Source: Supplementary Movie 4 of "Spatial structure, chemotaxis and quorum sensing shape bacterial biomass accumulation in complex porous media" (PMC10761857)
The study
The authors grow the gut bacterium Escherichia coli MG1655 in a PDMS microfluidic chip with irregular pores under constant flow. They test how pore structure, flow, chemotaxis and the signalling molecule autoinducer-2 (AI-2) affect where bacteria settle and grow.

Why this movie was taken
It is the mutant counterpart of a wild-type movie of early colonization. The strain is ΔluxS, which lacks the AI-2 synthase and makes no AI-2 but is still motile and chemotactic; the genotype comes from the caption, not from a label in the frames. The chip was first filled with cells in motility buffer, then perfused with sterile minimal medium containing glucose (0.1 µL/min, 37 °C). Phase contrast, single panel; no fluorescent marker is shown. Red lines outline the dead-end pore (DEP), a cavity off the flow path; cyan lines outline the transmitting pores (TP), the connected channels that carry flow. The regions outside the pores are solid grains. One frame per hour, printed 1 to 19 hr. No scale bar or flow direction is shown.

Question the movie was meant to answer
How are bacteria that cannot make AI-2 distributed between the dead-end pore and the transmitting pores over the first 19 h, and does this change with time?

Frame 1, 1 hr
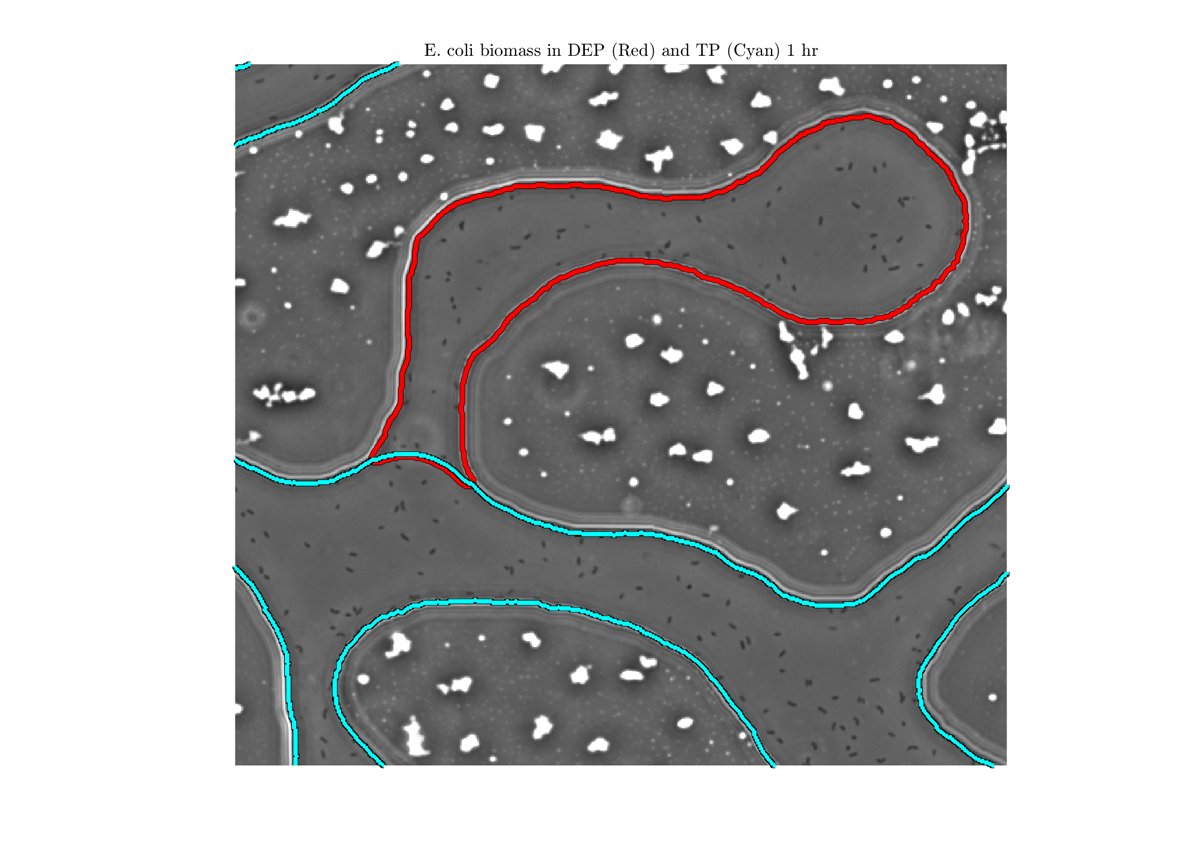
The bacteria here live in two linked habitats. Flow through the transmitting pores renews glucose, shears the cells and carries off what they secrete. The dead-end pore opens onto that flow only at its mouth, so its long neck and terminal bulb should exchange solutes mainly by diffusion. Cells there are sheltered, but their nutrients must diffuse in, and their secretions can linger. In wild-type E. coli, LuxS makes the precursor of AI-2, which other work shows attracts cells through LsrB and the Tsr chemoreceptor. The ΔluxS cells can swim and follow gradients but cannot build this self-made one, so the movie tests where they settle without it. Loss of LuxS also disrupts the activated methyl cycle, so later differences need not reflect signalling alone.

At 1 hr the population is a sparse inoculum of single short rods, dark in phase contrast, with a few close pairs that may be dividing or just adjacent. Cells occupy both habitats, including the bulb, and have formed no microcolonies or biofilm; the bright bodies lie within the grains, outside the pore space. This spread probably reflects the initial filling. Cells remaining in the flow channels are probably surface-attached, though one frame cannot separate attached from swimming cells.

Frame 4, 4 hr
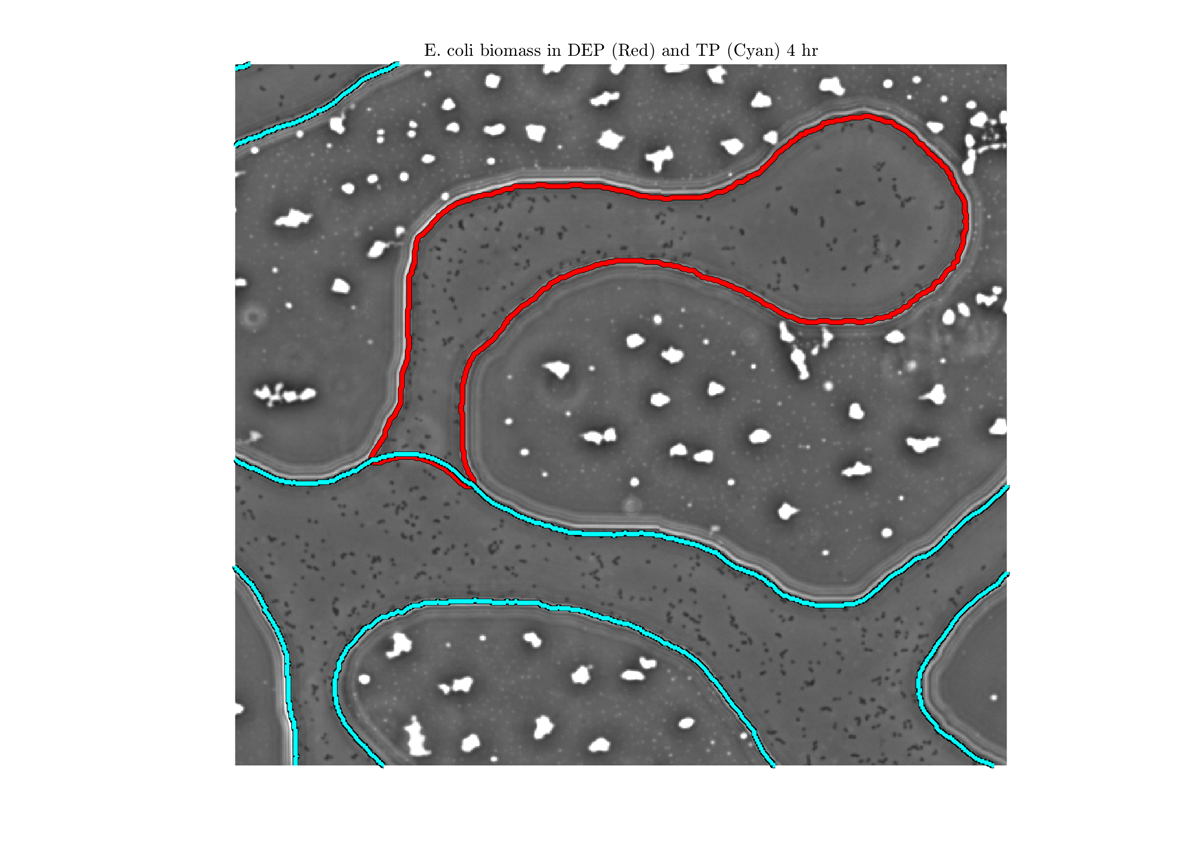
Both habitats gain ΔluxS cells, mostly by recruitment early on rather than by growth in place, and the flow channels pull ahead. The steepest rise comes between 1 and 2 hr, when cell number more than doubles in the transmitting pores but rises less than twofold in the dead-end pore. Nearly all the 1-hr rods stay in place, and most newcomers are short single cells scattered independently of them, so cells from elsewhere in the chip are probably settling, since the incoming medium is sterile. Division likely contributes, but doubling in glucose minimal medium typically takes about an hour or more.

Gains then slow. Between 3 and 4 hr almost every cell keeps its position in both habitats, which supports surface attachment. The dead-end pore fills along its bend, which reaches or exceeds channel density, more than in its bulb, consistent with entry through the mouth, although better nutrient supply there could also favour growth. By 4 hr the channels hold about half as many cells again per area as the dead-end pore, and the bulb is sparsest. In the wild-type counterpart movie the dead-end pore instead pulls ahead by 3 to 4 hr; one chip of each strain makes missing AI-2 a plausible cause, not a proven one.

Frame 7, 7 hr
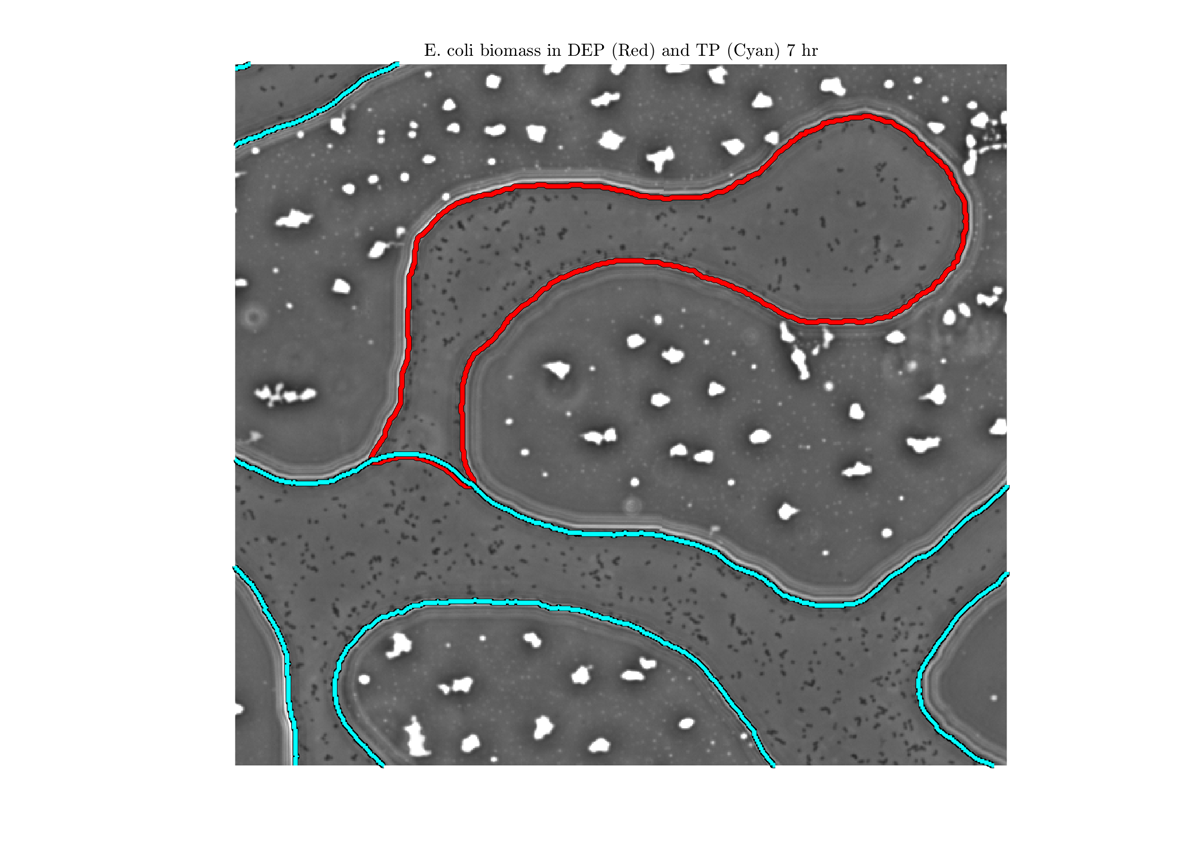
The ΔluxS population has entered a near-plateau: early settlement has largely stopped, and growth in place is still too slow to replace it. From 4 to 7 hr, cell number changes little in the flow channels or the dead-end pore, with at most a small gain in the channels and along the neck. Many rods in the bulb keep the same positions and grouping for three hours, so cells there are probably attached too, even though they are sheltered from shear.

Unrestrained doubling every hour or so would have multiplied these cells several-fold, yet no microcolonies form. Cells are probably adapting slowly from motility buffer to growth medium, or dividing while daughters leave. Flow could remove daughters from the channels, but in the bulb they would have to swim out, so slow growth or lag is the simpler explanation there. The bulb still gains no clear excess of cells, and attached cells cannot redistribute by chemotaxis unless they detach.

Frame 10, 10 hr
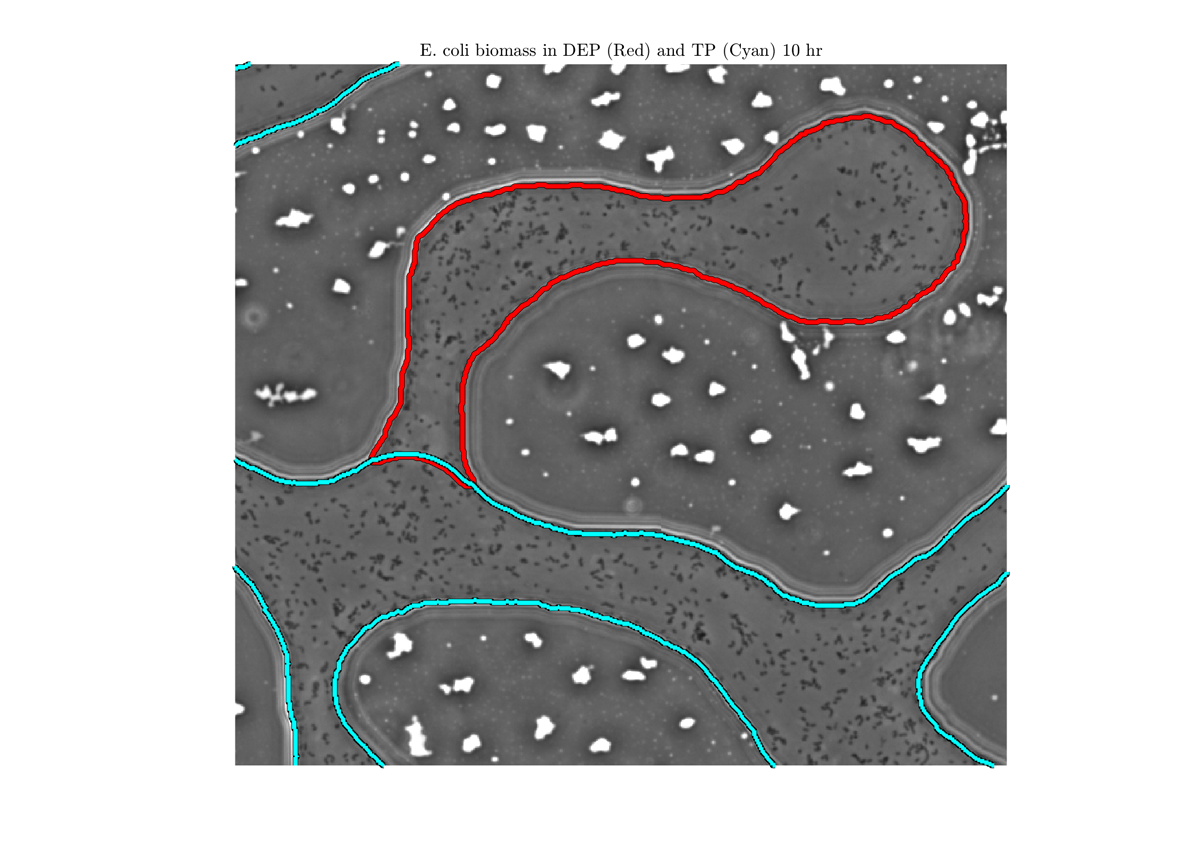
The ΔluxS cells are leaving the plateau, and growth in place now probably adds to the population in both habitats. Cell number changes little from 7 to 8 hr, then cell cover climbs through 9 and 10 hr. In the flow channels, hardly any new separate bodies appear, but those already there lengthen and thicken into small tight groups, as expected if attached cells enlarge, divide and keep some daughters despite the shear. This fits the end of a lag after the switch from motility buffer to glucose medium.

The dead-end pore adds scattered single rods as well as groups, along its neck and in its bulb. Daughters that detach and resettle nearby, or swimmers entering, would explain these, and diffusion is probably supplying enough glucose even at the far end. Cover there roughly doubles in three hours, against about a 1.7-fold rise in the channels, so the dead-end pore begins to close the gap. Both rises are well short of hourly doubling, suggesting slow growth or continued loss of daughters. The bend is already more crowded than the channels, while the bulb remains sparser than either and shows no disproportionate build-up.

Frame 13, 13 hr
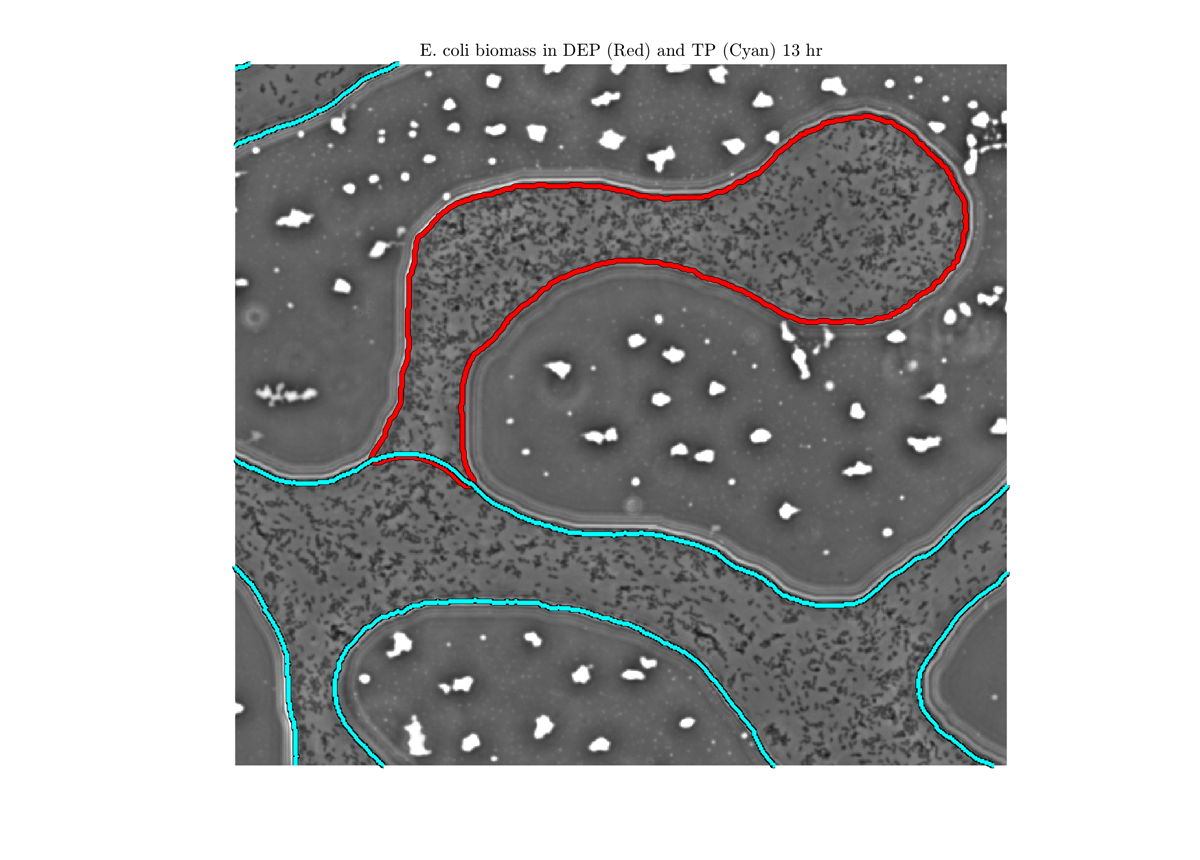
The ΔluxS population is expanding steadily, and the dead-end pore now overtakes the flow channels. Cell number in the dead-end pore rises about two- to threefold in three hours, against about twofold in the channels, and average crowding in the two habitats crosses at about 11 to 12 hr. These rises imply net doubling every two to three hours, slower than free growth in glucose medium usually is. In other work, attached MG1655 divided less than half as fast as cells in bulk medium (PMC4604555); loss of daughters could slow the net gain too.

The bulb gains fastest, nearly threefold, and so catches up with channels it had lagged behind. The bend was already more crowded than the channels and rises less steeply, as cells begin to touch and overlap. The mouth stays thinner, perhaps because flow there strips cells away.

Cells in the channels also multiply, forming tight groups and chains of touching rods, as expected if attached cells divide in place. Those in the dead-end pore spread more evenly, so daughters probably swim and resettle there, and swimmers entering from the channels may add to them. Filling the dead-end pore therefore does not require self-made AI-2, although AI-2 could still strengthen it in wild type.

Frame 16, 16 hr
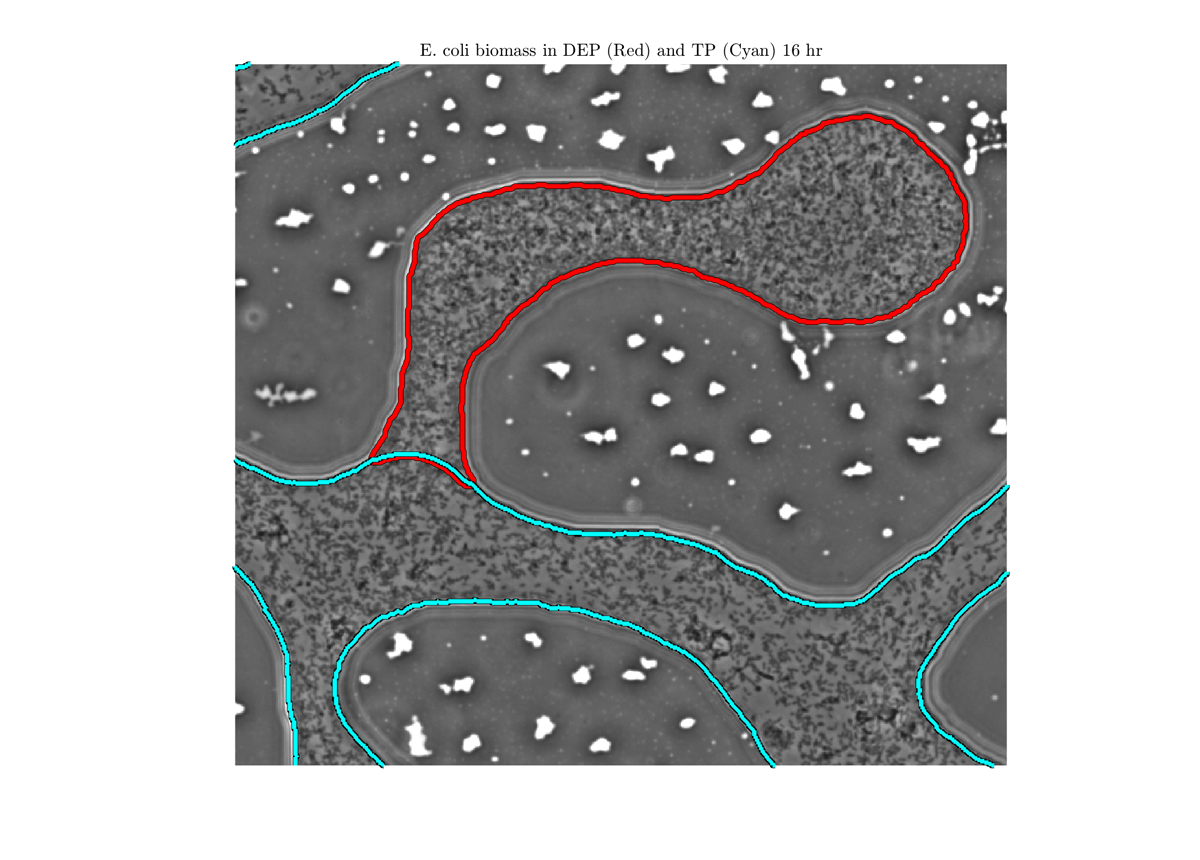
The ΔluxS cells now crowd the dead-end pore through its depth, while those in the flow channels stay in a sparser surface layer and begin building microcolonies. In the dead-end pore, crowding is strongest at the bend and along the neck by 14 hr, then spreads through the bulb by 15 to 16 hr. Single rods give way to a mottled texture of sharp and blurred cells whose pattern changes more from hour to hour than that of the channel cells, so many probably swim or float above the surface. Slow exchange would retain these daughters. Overlapping cells hide one another, so the apparent slowing after 15 hr need not mean growth has slowed.

In the channels, rods keep multiplying at the surface with gaps between them. Beside the central grain, a dark chain of cells lengthens until 15 hr, then by 16 hr has broken into a knot, a ring and separate strands, so shear probably tears or bends what adhesion and division build. A second clump, near the neighbouring grain, gains bright spots over the same hours, suggesting stacked, adherent daughters. Cells without AI-2 can therefore both fill the shelter and aggregate under flow.

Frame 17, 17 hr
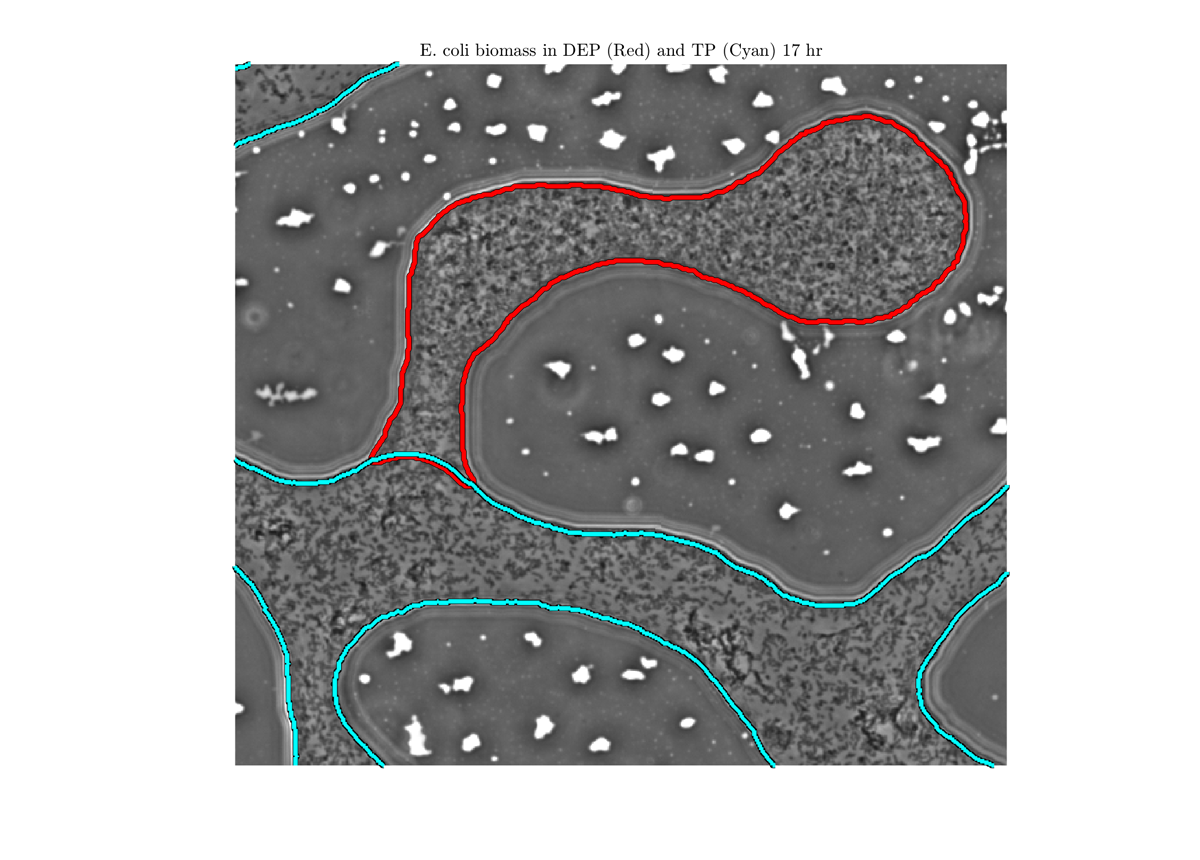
The ΔluxS cells in the dead-end pore are now close to the limit of what this view can count, while surface growth in the flow channels shifts further toward microcolonies. In the bend and bulb, the mottling becomes slightly coarser and higher in contrast, consistent with more cells stacked through the depth. Dense cells there may be starting to draw down glucose and oxygen faster than diffusion restores them, but the frames cannot show this. The mouth remains thinner.

In the channels, the clump beside the central grain spreads along the surface and gains bright spots, the clump near the neighbouring grain gains dark strands around a bright patch, and further small clusters become distinct elsewhere, including in the channel just outside the dead-end mouth. Retained daughters, and perhaps captured passing cells, would explain this. In another K-12 strain, Ag43 holds aggregates together, and loss of luxS strongly reduces aggregation but also lowers motility (PMC5056481). These clumps therefore suggest that growth plus adhesion can suffice without AI-2, though perhaps less efficiently.

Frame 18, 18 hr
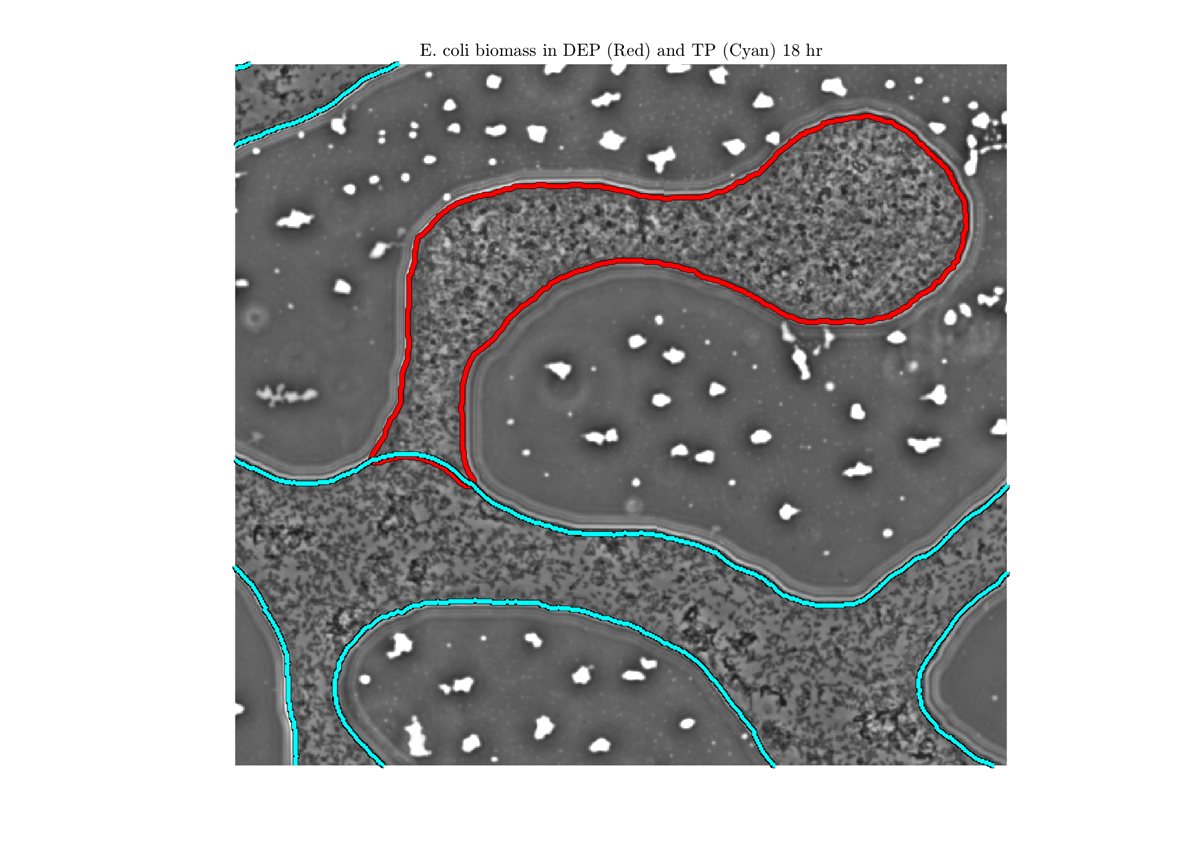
The dead-end pore keeps its dense, layered ΔluxS population, while in the flow channels adhesion and shear now seem to reshape some clumps as others enlarge. From the bend to the bulb, the mottling coarsens again, with more dark, rounded spots and small rings. These are probably cells at other depths or standing on end, consistent with further crowding, though they can no longer be counted. The pattern there is almost completely renewed within the hour, as expected if many cells swim, drift or are replaced, whereas the channel layer keeps much of its arrangement, as expected of attached cells. The mouth stays thinner.

In the channels, the clump beside the central grain looks more broken up and slightly less bright, with strands trailing along the surface, while the one near the neighbouring grain broadens and brightens and the clump at the central grain's opposite end becomes more distinct. Shear probably strips or rearranges loosely held daughters at some sites as others accumulate, so microcolony growth is not steady. Gaps persist between surface rods, and the dead-end pore remains the more crowded habitat without self-made AI-2.

